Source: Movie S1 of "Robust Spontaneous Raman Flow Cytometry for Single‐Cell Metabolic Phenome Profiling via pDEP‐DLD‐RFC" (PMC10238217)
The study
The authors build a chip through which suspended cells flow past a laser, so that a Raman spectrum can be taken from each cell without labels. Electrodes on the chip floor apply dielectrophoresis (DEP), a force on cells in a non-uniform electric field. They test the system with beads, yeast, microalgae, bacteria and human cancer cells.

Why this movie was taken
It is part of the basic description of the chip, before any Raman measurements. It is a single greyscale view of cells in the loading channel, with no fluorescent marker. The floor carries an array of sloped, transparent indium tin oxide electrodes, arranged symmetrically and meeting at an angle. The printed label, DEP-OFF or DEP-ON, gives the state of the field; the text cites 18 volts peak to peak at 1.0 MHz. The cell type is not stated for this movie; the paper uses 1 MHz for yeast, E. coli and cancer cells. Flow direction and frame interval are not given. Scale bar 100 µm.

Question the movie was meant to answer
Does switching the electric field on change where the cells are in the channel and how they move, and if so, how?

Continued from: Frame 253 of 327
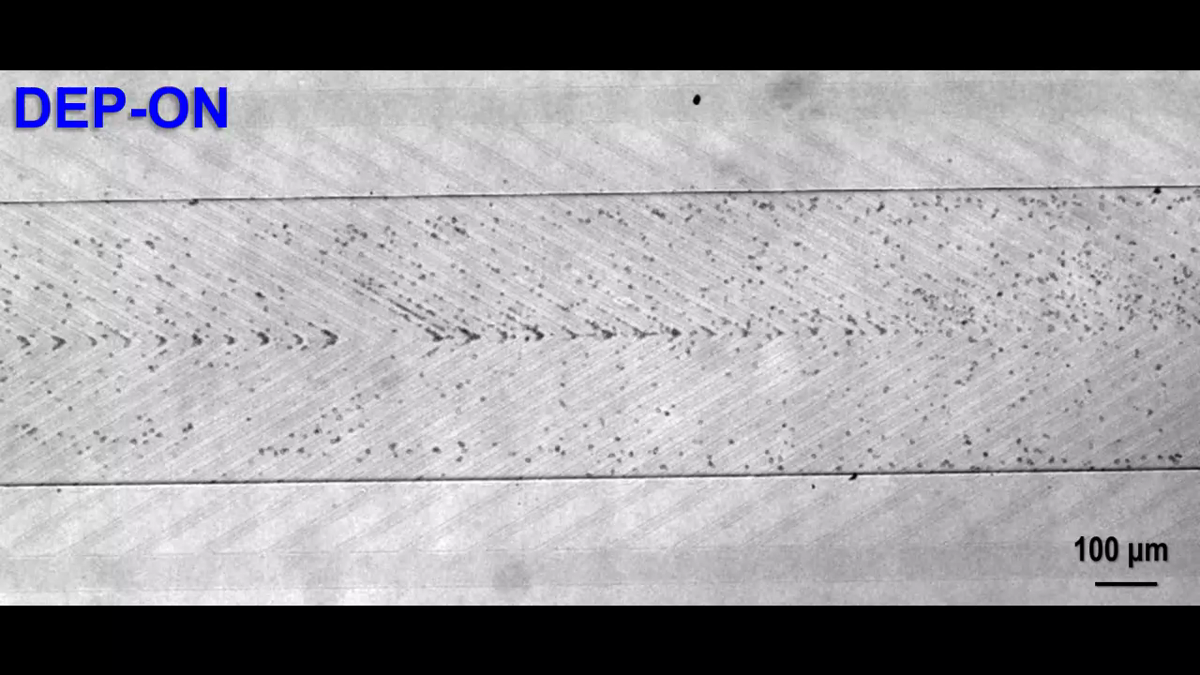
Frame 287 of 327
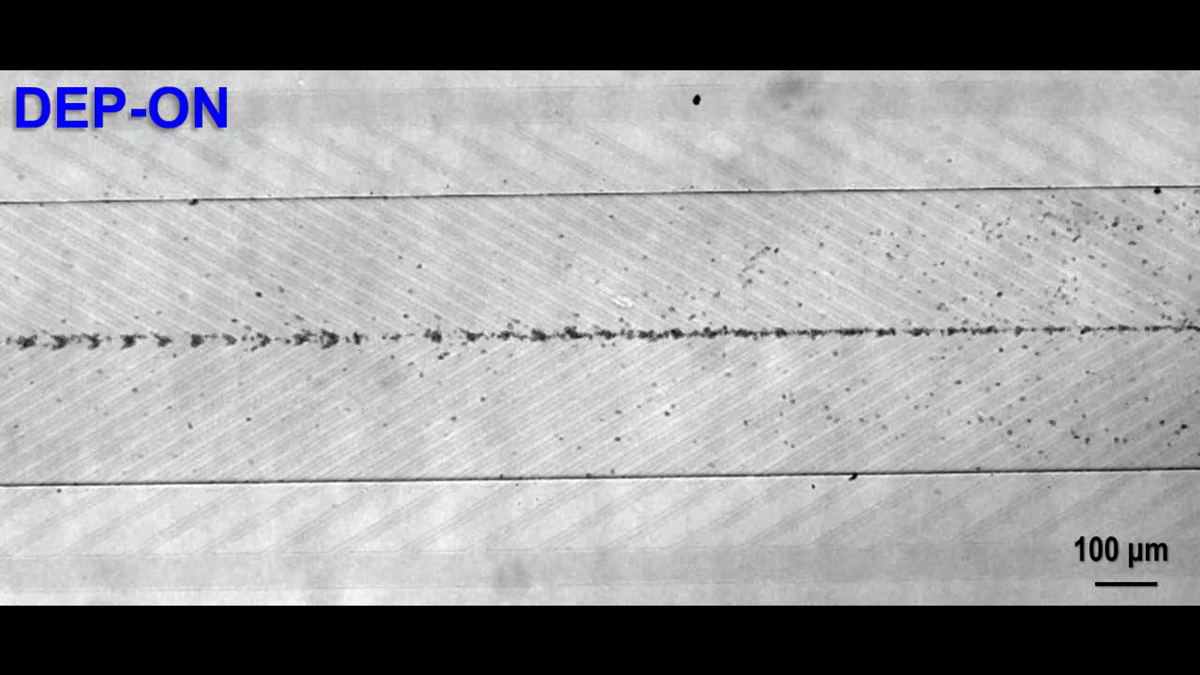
The field has now rebuilt one midline file along the whole view, because cells keep sliding along the electrode arms while almost no new cells enter near the walls. The scattered lane at the far end has collapsed onto the chevron tips from its upstream side, confirming that the downstream electrodes work.

The wall bands have moved inward unevenly: upstream they have emptied into the file, while downstream they still lie tens of micrometres from the walls. Under a uniform field, cells starting at both walls should move inward at similar rates along the channel. The slant of the bands therefore supports a weaker effective force downstream, although the electrode layout beyond the view could contribute.

The dense slanted row beyond the persistent gap has drained into the file, so it was a slow queue rather than a permanent trap. A few cells are again visible in the gap, while clumps persist at the tips on either side. Some isolated cells remain fixed and are probably stuck.

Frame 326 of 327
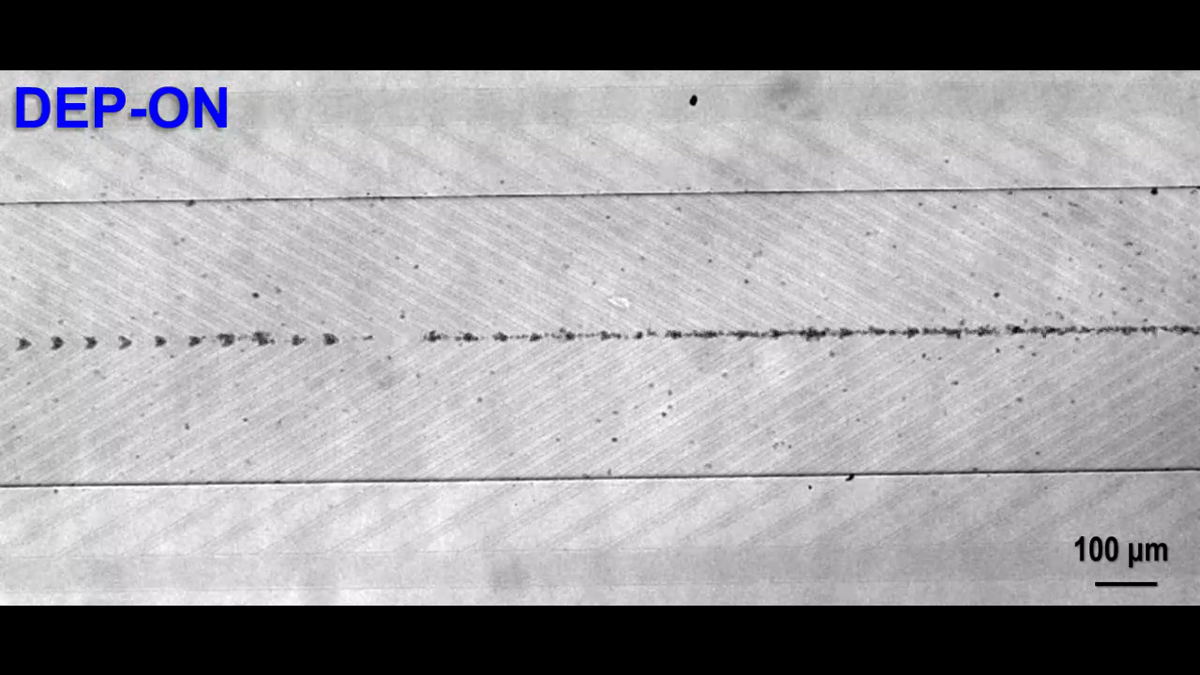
The field has completed the second focusing: the last wall bands slid inward and downstream, and nearly all mobile cells now lie on the midline. The same result after a full release shows that the electrodes position cells reversibly. Bodies still scattered off the line mostly keep their places and are probably stuck, though at least one is a mobile cell that came to rest off the line early in this field-on period.

With few cells now arriving, the upstream clumps shrink to small, similar-sized arrowheads, one per chevron tip, and several barely change late in the interval. Each tip probably holds a few cells in the angle between its arms, while crowding and drag push any excess onward. That qualifies my earlier view that tips only slow cells, though balanced arrival and loss could look the same.

The file thins from upstream, and the persistent gap, crossed by a few cells earlier, is almost empty, as expected if its chevrons hold cells poorly. The static file cannot show which way the force acts, but the slow creep of cells after the first release favours attraction to the electrode edges.

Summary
Single cells about 7 µm across, probably yeast, are carried by laminar flow over chevron-shaped electrodes. At frame 1, field off, they are dispersed, with crowds along both walls that are themselves moving. After the field comes on (label at frame 16), polarised cells resist crossing the electrode edges, so drag slides them along the slanted arms to the midline. The sideways push is several times stronger upstream than at the far end. By frame 108 nearly all mobile cells form one file, clumped at chevron tips about 55 µm apart, with cells leaking from tip to tip.

The label turns to DEP-OFF at frame 137, and the clumps let go together about five frames later. The released file creeps at about 15 µm per frame. A dense batch, probably collected upstream, overtakes it from frame 156 at about 100 µm per frame, as a band up to about 110 µm wide. The batch then stretches out by speed, so that by frame 226 the central lane is a slow tail moving about 16 µm per frame, probably next to the floor. Sideways mixing is slight, so unfocusing depends mainly on new arrivals.

After the field returns (label at frame 240), the cells refocus from the upstream end. By frame 326 the file is restored, with small arrowheads at the upstream tips and an almost empty gap at two probably faulty chevrons. The frame interval is unknown and about every third step seems to skip a frame, so speeds are only relative.

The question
Yes: the field changes both where cells are and how they move, and the movie answers this clearly. With the field on, cells leave the walls, slow down, line up along the electrode arms, move to the midline and pause at chevron tips (frames 27–108, repeated in 242–326). With it off, cells keep their lanes and pass the tips without stopping (frames 156–226). Two focusing episodes separated by a release make the field the likely cause, although recovery was incomplete: the walls never refilled to their frame 1 level. The mechanism is only partly answered. Slow creep after release suggests that the tips hold cells against the floor, which favours attraction to the electrodes. The authors' caption calls this positive DEP, meaning attraction to strong field, and live yeast in deionised water were trapped at electrode edges at 1 MHz in another chip (PMC7281093). In the paper's second movie, single cells rest at the edge of each electrode apex. This movie alone does not resolve cell height or true speed.

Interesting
First, late in the second focusing, upstream tips keep similar-sized arrowheads of a few cells. A tip may have a limited capacity, set by trap geometry and attraction between neighbouring dipoles. I am moderately sure; balanced arrival and loss could look the same. Stopping the supply and tracking single cells at different voltages would test it.

Second, most isolated bodies off the line hold their positions with the field on or off, and are probably stuck cells or surface marks; I am fairly confident of that. At least one is different: a pale cell near a wall sat still during the first field-on period and left when the clumps let go, so the field can also hold cells away from the tips, perhaps at electrode defects. A viability dye, a coated channel and focusing through the depth would separate these.

Third, one fast body keeps two lobes and turns end over end over many frames (176–188), so it is probably a budding cell or two joined cells; I am fairly confident it is not a chance overlap. Whether such pairs form during focusing is unknown. High-magnification imaging, a bud-scar stain and comparison with cells never exposed to the field would test it.

